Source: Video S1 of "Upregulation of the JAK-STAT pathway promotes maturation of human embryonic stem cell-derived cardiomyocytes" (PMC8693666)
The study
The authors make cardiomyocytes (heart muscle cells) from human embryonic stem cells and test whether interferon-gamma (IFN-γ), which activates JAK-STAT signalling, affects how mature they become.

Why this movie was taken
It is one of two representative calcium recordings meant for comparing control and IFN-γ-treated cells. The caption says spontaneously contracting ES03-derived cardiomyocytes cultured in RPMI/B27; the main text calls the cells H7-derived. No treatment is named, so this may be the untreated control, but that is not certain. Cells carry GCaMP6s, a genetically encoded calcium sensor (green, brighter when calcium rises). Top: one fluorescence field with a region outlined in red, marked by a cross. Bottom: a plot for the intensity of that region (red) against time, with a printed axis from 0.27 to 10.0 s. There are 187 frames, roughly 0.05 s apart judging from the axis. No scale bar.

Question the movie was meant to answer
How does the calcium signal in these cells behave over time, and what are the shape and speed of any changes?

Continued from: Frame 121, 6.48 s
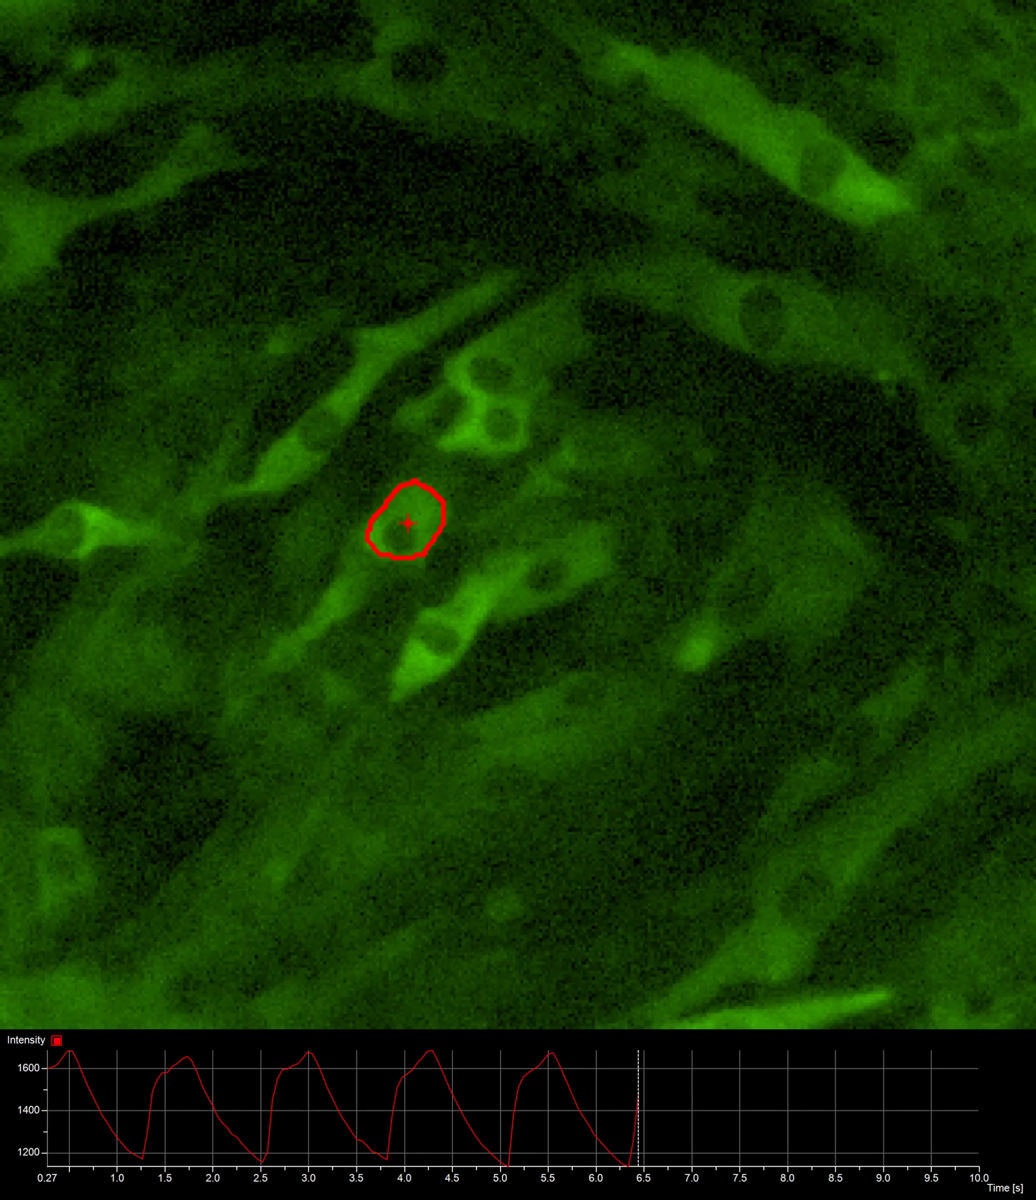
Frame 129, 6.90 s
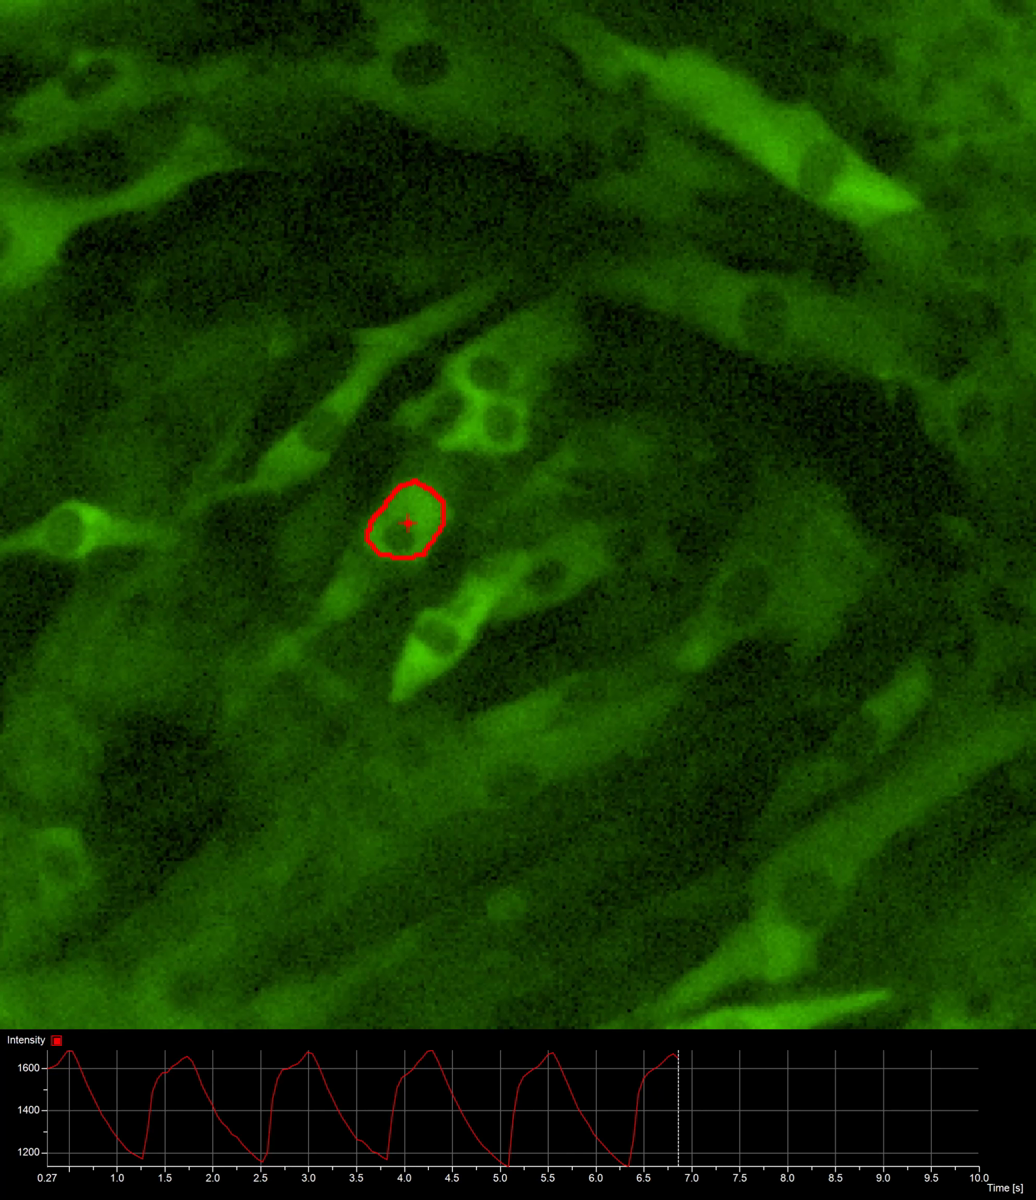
The cells carry their sixth beat to its crest, and the outlined cell may just be starting to clear calcium. Its GCaMP6s signal slows near 1560 around 6.55 s, creeps to about 1670 by 6.8 s, then dips slightly. The peak comes about 1.25 s after the last and is nearly as high, so the deep trough before it again left release height almost unchanged.

The large spindle-shaped cell keeps brightening through this late phase, most at its tapered end, which also becomes sharper and reaches slightly further. Its smaller early gain therefore reflects a later rise, through slower calcium build-up, contraction concentrating or refocusing its cytosol, or both. Many flat cells share this slow climb.

The cluster patch that released calcium before this beat starts with a lower crest than usual and climbs late instead of fading, as after the previous early release. Store depletion or refractory release channels could produce that. The narrow cell below the region holds a plateau, and the thin process stays below its usual early peak. Cells fire together but reach their apparent peaks at different times.

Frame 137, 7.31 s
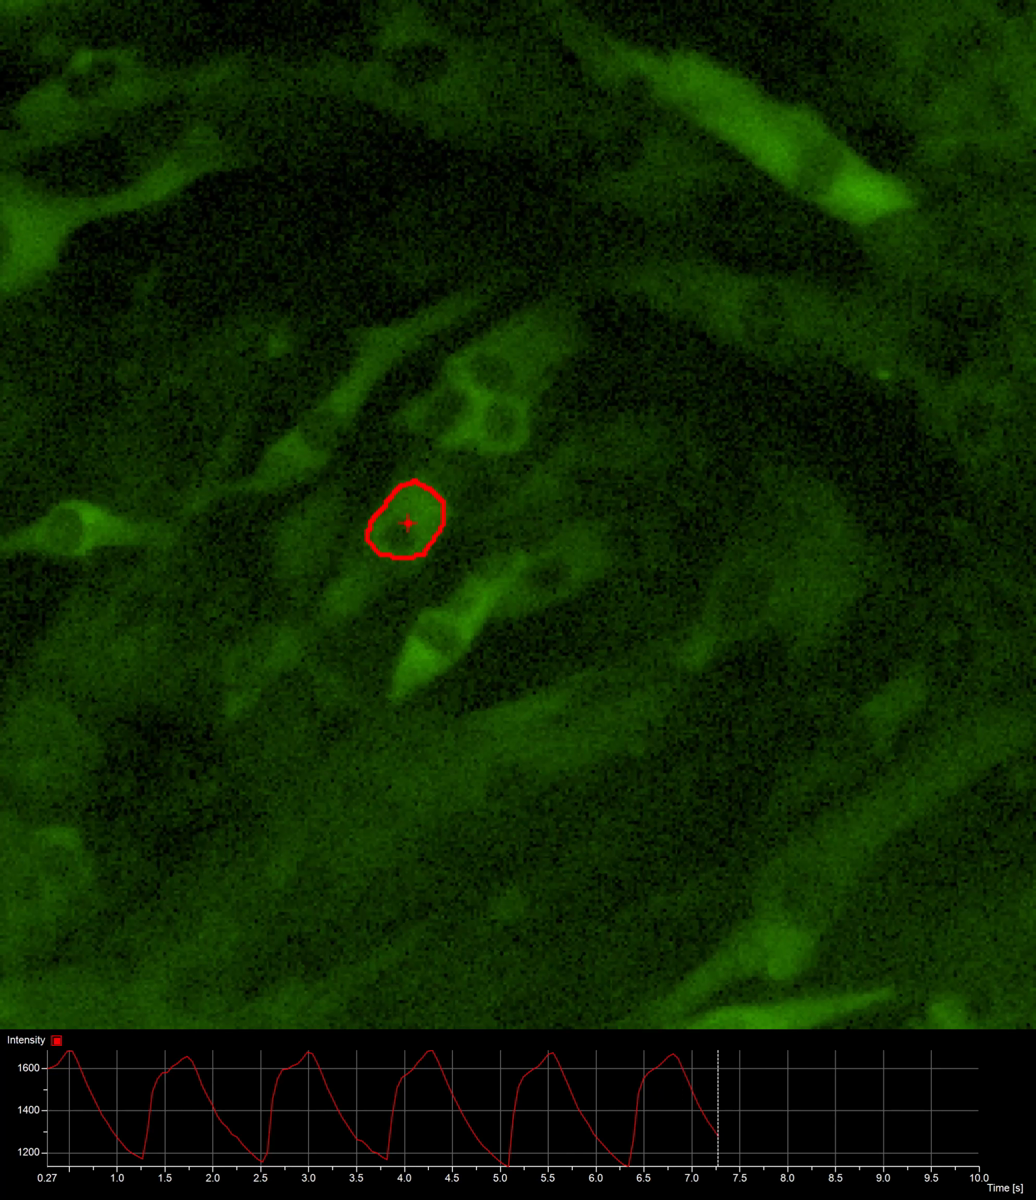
The cells clear the calcium of their sixth beat and are about 70% of the way down. In the outlined region, GCaMP6s turns over near 1670 at 6.8 s, confirming the slight dip in the last note, and falls smoothly to about 1290 by 7.27 s, reaching halfway after roughly 0.3 s. This matches earlier declines, so removal, probably led by SERCA with help from the sodium-calcium exchanger, shows no clear slowing over six beats, within the limits of a slow sensor.

The layer dims together, and the nuclei of flat cells fade into the emptying cytosol. The large spindle-shaped cell dims less, but its sharp, tapered end becomes blunter and draws back slightly, reversing its change during the crest. That probably reflects relaxation or a return to its former focus, supporting a small mechanical share in its late brightening. The speck at another cell's edge stands out again only because the cell around it dims.

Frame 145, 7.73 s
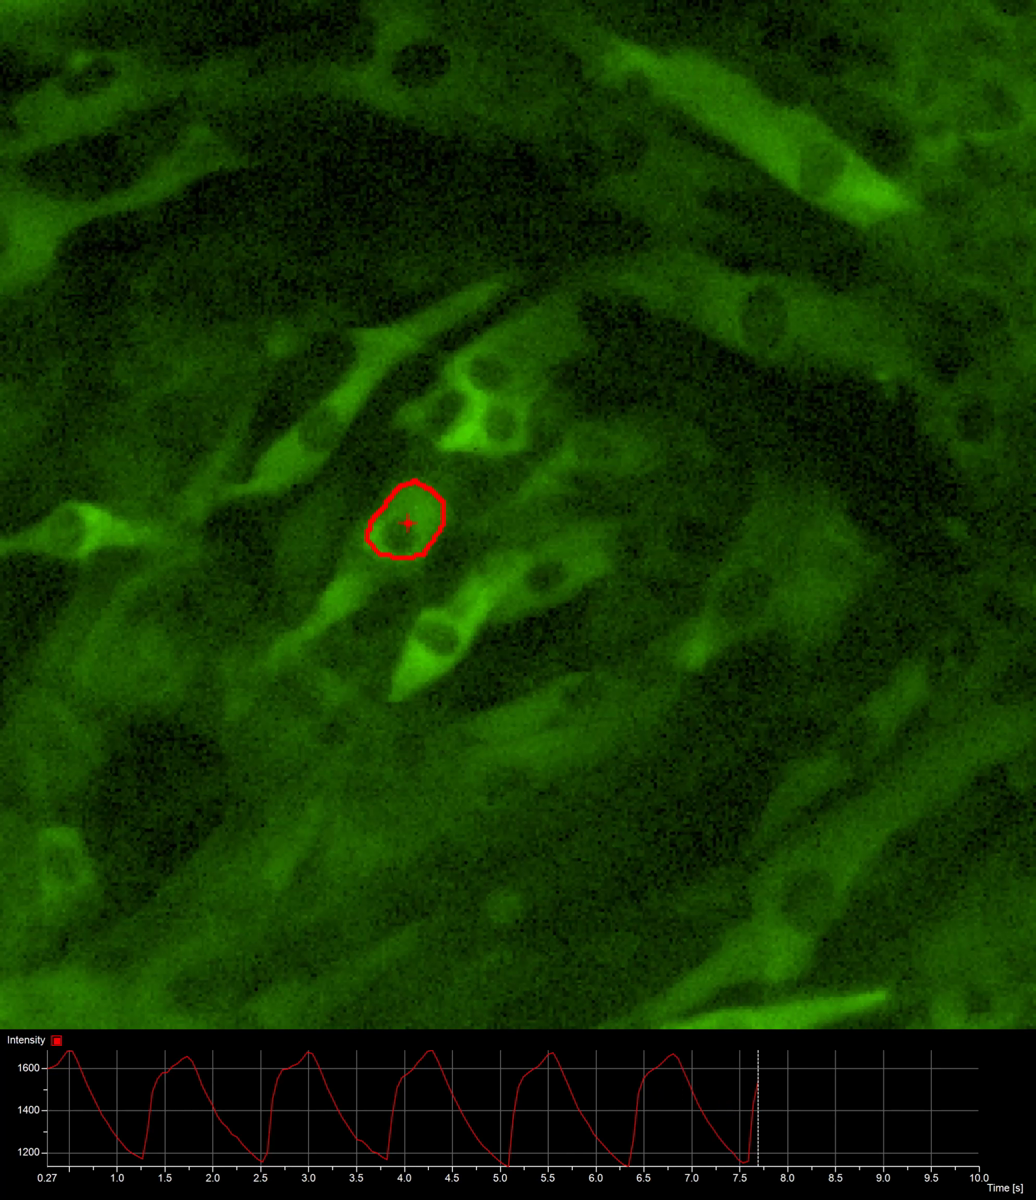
The cells finish clearing their sixth calcium load and fire a seventh beat. In the outlined region, GCaMP6s bottoms near 1155 at about 7.5 s, edges up slightly for under 0.1 s, then rises steeply past 1500 by 7.68 s. The steep rise starts about 1.25 s after the last, so the pacemaker still holds near 48 per minute. The small foot, also seen before the third beat, may be early calcium entry before store release, though noise could make it.

Before that upstroke, two neighbouring sites release calcium on their own. A limb of cytosol in the cluster brightens by about a fifth near 7.5 s, and the tip of the broad cell by over 40% within the next 0.1 s, while the layer stays dark. The broad cell's tip did the same before the fifth beat, so these are probably favoured release sites in the store.

The outlined trough returns to the level of the earliest ones, so beat-to-beat variation fits and bleaching is unlikely. Cells across the layer are dark at 7.57 s and bright by 7.67 s, still too synchronous to order. As cytosolic calcium rises, a thin process, apparently continuous with the outlined cell, brightens, so the region samples only part of this cell.

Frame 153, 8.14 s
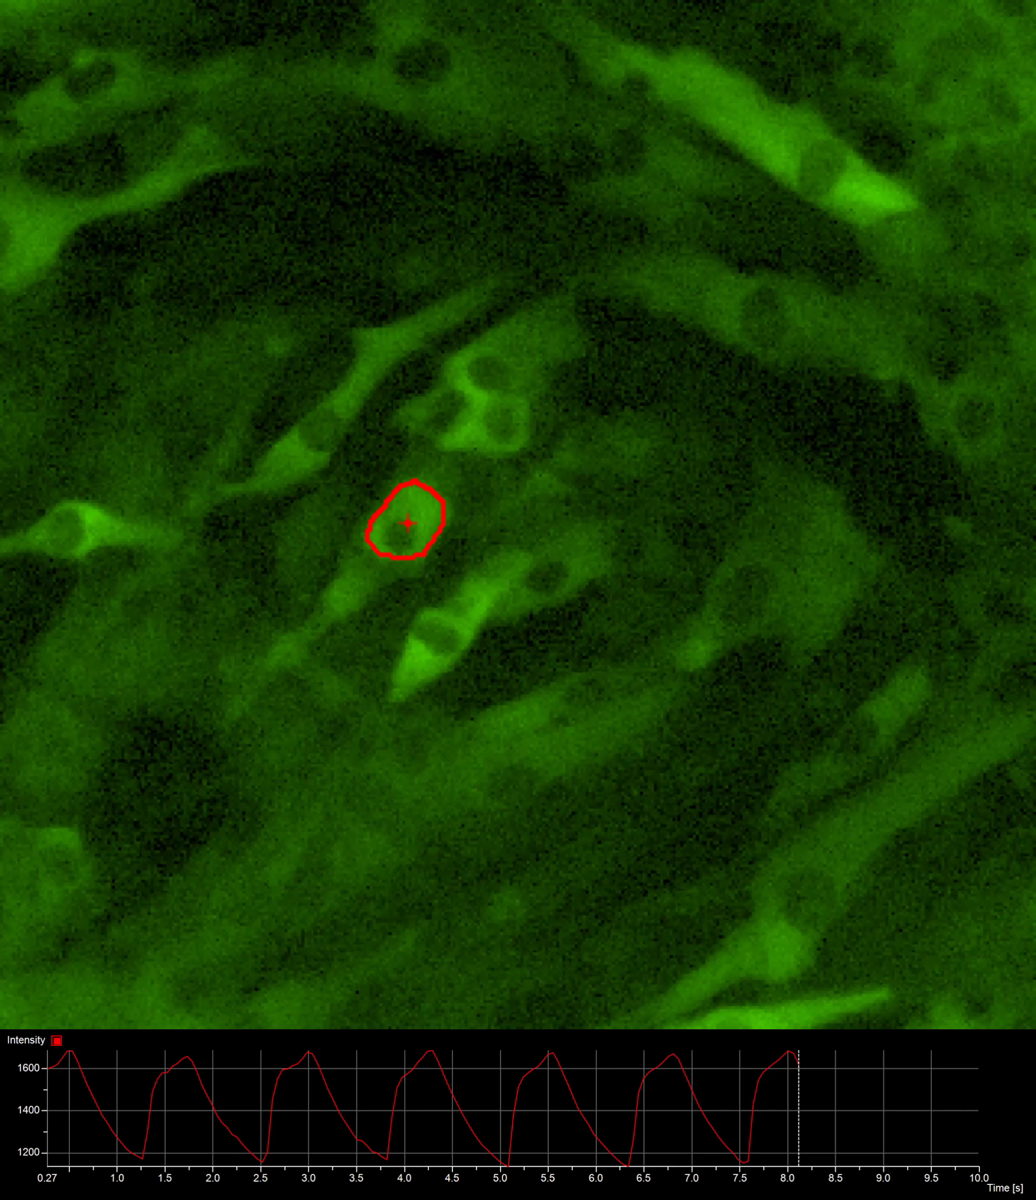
The cells carry their seventh beat to its crest, and the outlined cell begins clearing calcium. Its GCaMP6s signal slows after the steep upstroke, climbs to about 1680 near 8.03 s, then dips to roughly 1630. The peak comes about 1.23 s after the last and just as high, so release and presumably store refilling still repeat closely, despite the shallower trough before this beat.

The outlined cell's apparent process ends up dimmer than at 7.73 s, although the region remains brighter than it was then. If both belong to one cell, a uniform late calcium rise cannot explain this; the thin process may fill and clear faster than the cell body, or shift out of focus. The nearby cluster also loses its brightest patch, while the large spindle-shaped cell stays bright and its end brightens, repeating its late response. The broad cell's tip, which released calcium just before this beat, crests about 15% lower than in most earlier beats, again as expected if its store or release channels had not recovered.

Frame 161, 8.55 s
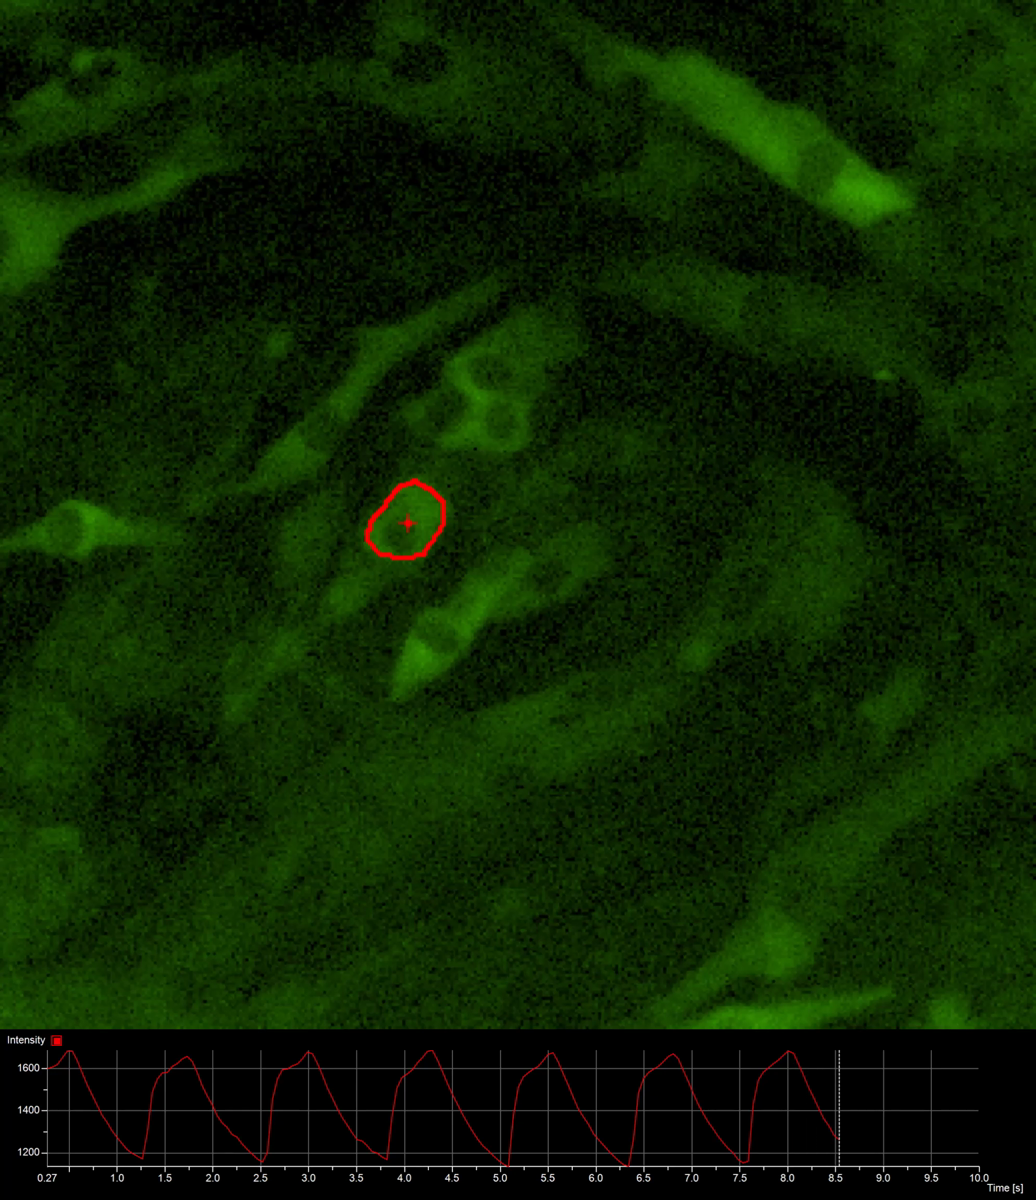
The cells clear the calcium of their seventh beat and are about four-fifths of the way down. In the outlined region, GCaMP6s falls from about 1630 to 1265, passing halfway roughly 0.3 s after its peak, like earlier declines. Removal, probably led by SERCA with help from the sodium-calcium exchanger, thus still shows no sign of tiring. The fall is again nearly straight and smooth, and no local early release shows in the neighbours during this stretch.

The branched cell at the field's edge and its flat neighbours dim steadily together, and their nuclei almost vanish. Nuclei in the brightest small cells, such as the narrow cell below the region, stay visible even now, as expected if those cells hold more cytosolic sensor and keep a higher baseline fluorescence; higher resting calcium is possible too. The large spindle-shaped cell's pointed end turns blunt again, so slight mechanical relaxation, or the focus change it brings, still accompanies calcium removal.

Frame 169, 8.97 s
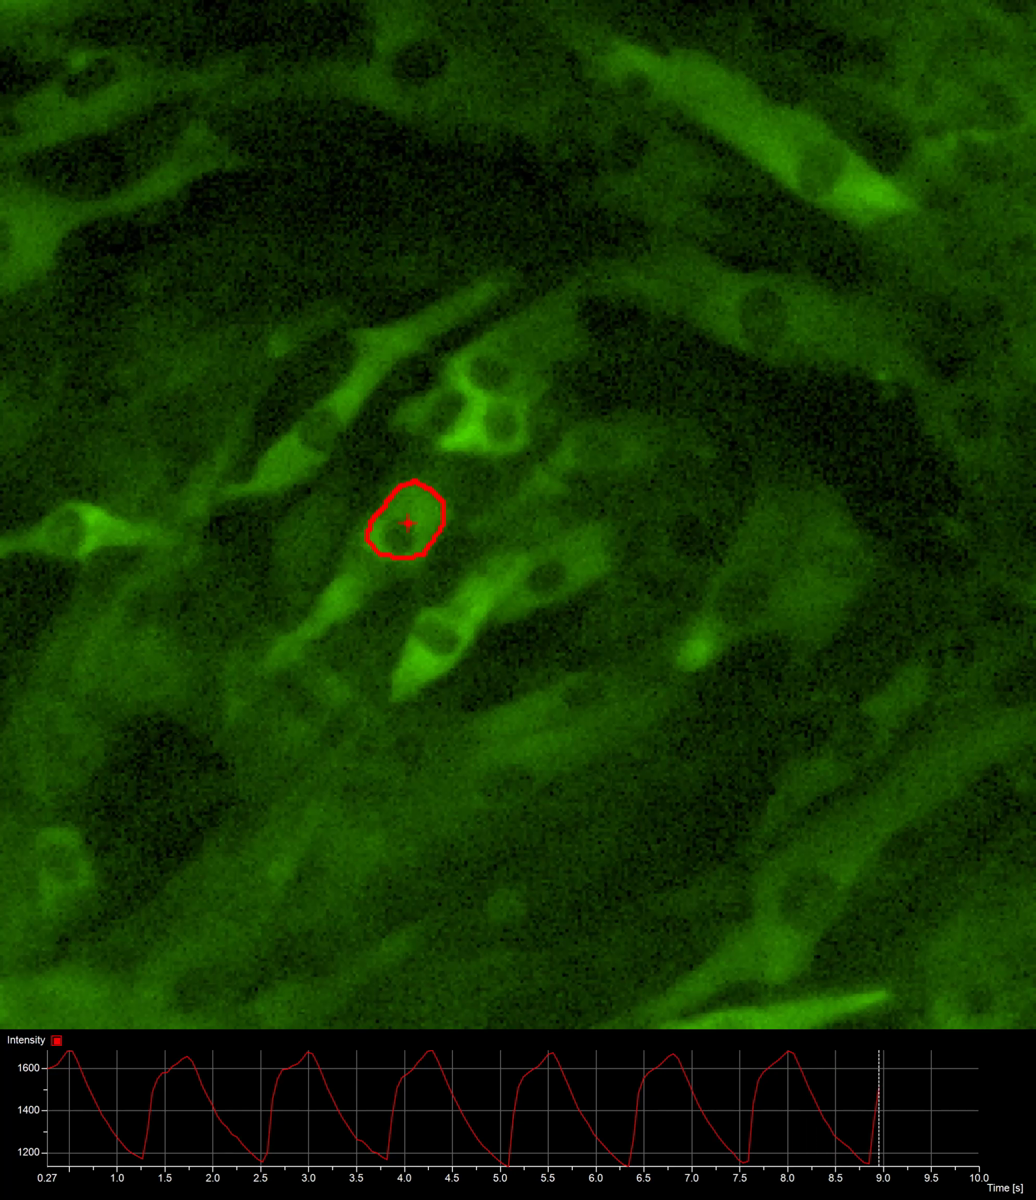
The cells finish clearing their seventh calcium load and fire an eighth beat on time. In the outlined region, GCaMP6s slows as it falls from about 1265 to 1150, nearly levels off just before 8.85 s, then jumps to about 1500 by 8.95 s. Upstrokes remain about 1.26 s apart, so the pacemaker still holds near 48 per minute. The brief levelling suggests that clearance is close to complete when the next action potential arrives, although slow sensor unbinding could set that floor.

Cells across the layer are dark at 8.81 s and clearly brighter by 8.92 s, consistent with gap-junction coupling. Unlike before several earlier beats, neither the cluster nor the broad cell's tip brightens clearly ahead of the layer, so local early release is not needed for the beat to arrive on time. The outlined cell's apparent process changes within that interval from a blunt stub to a longer, tapered strand. Its near and far parts brighten together, so rising calcium alone could reveal it without contraction.

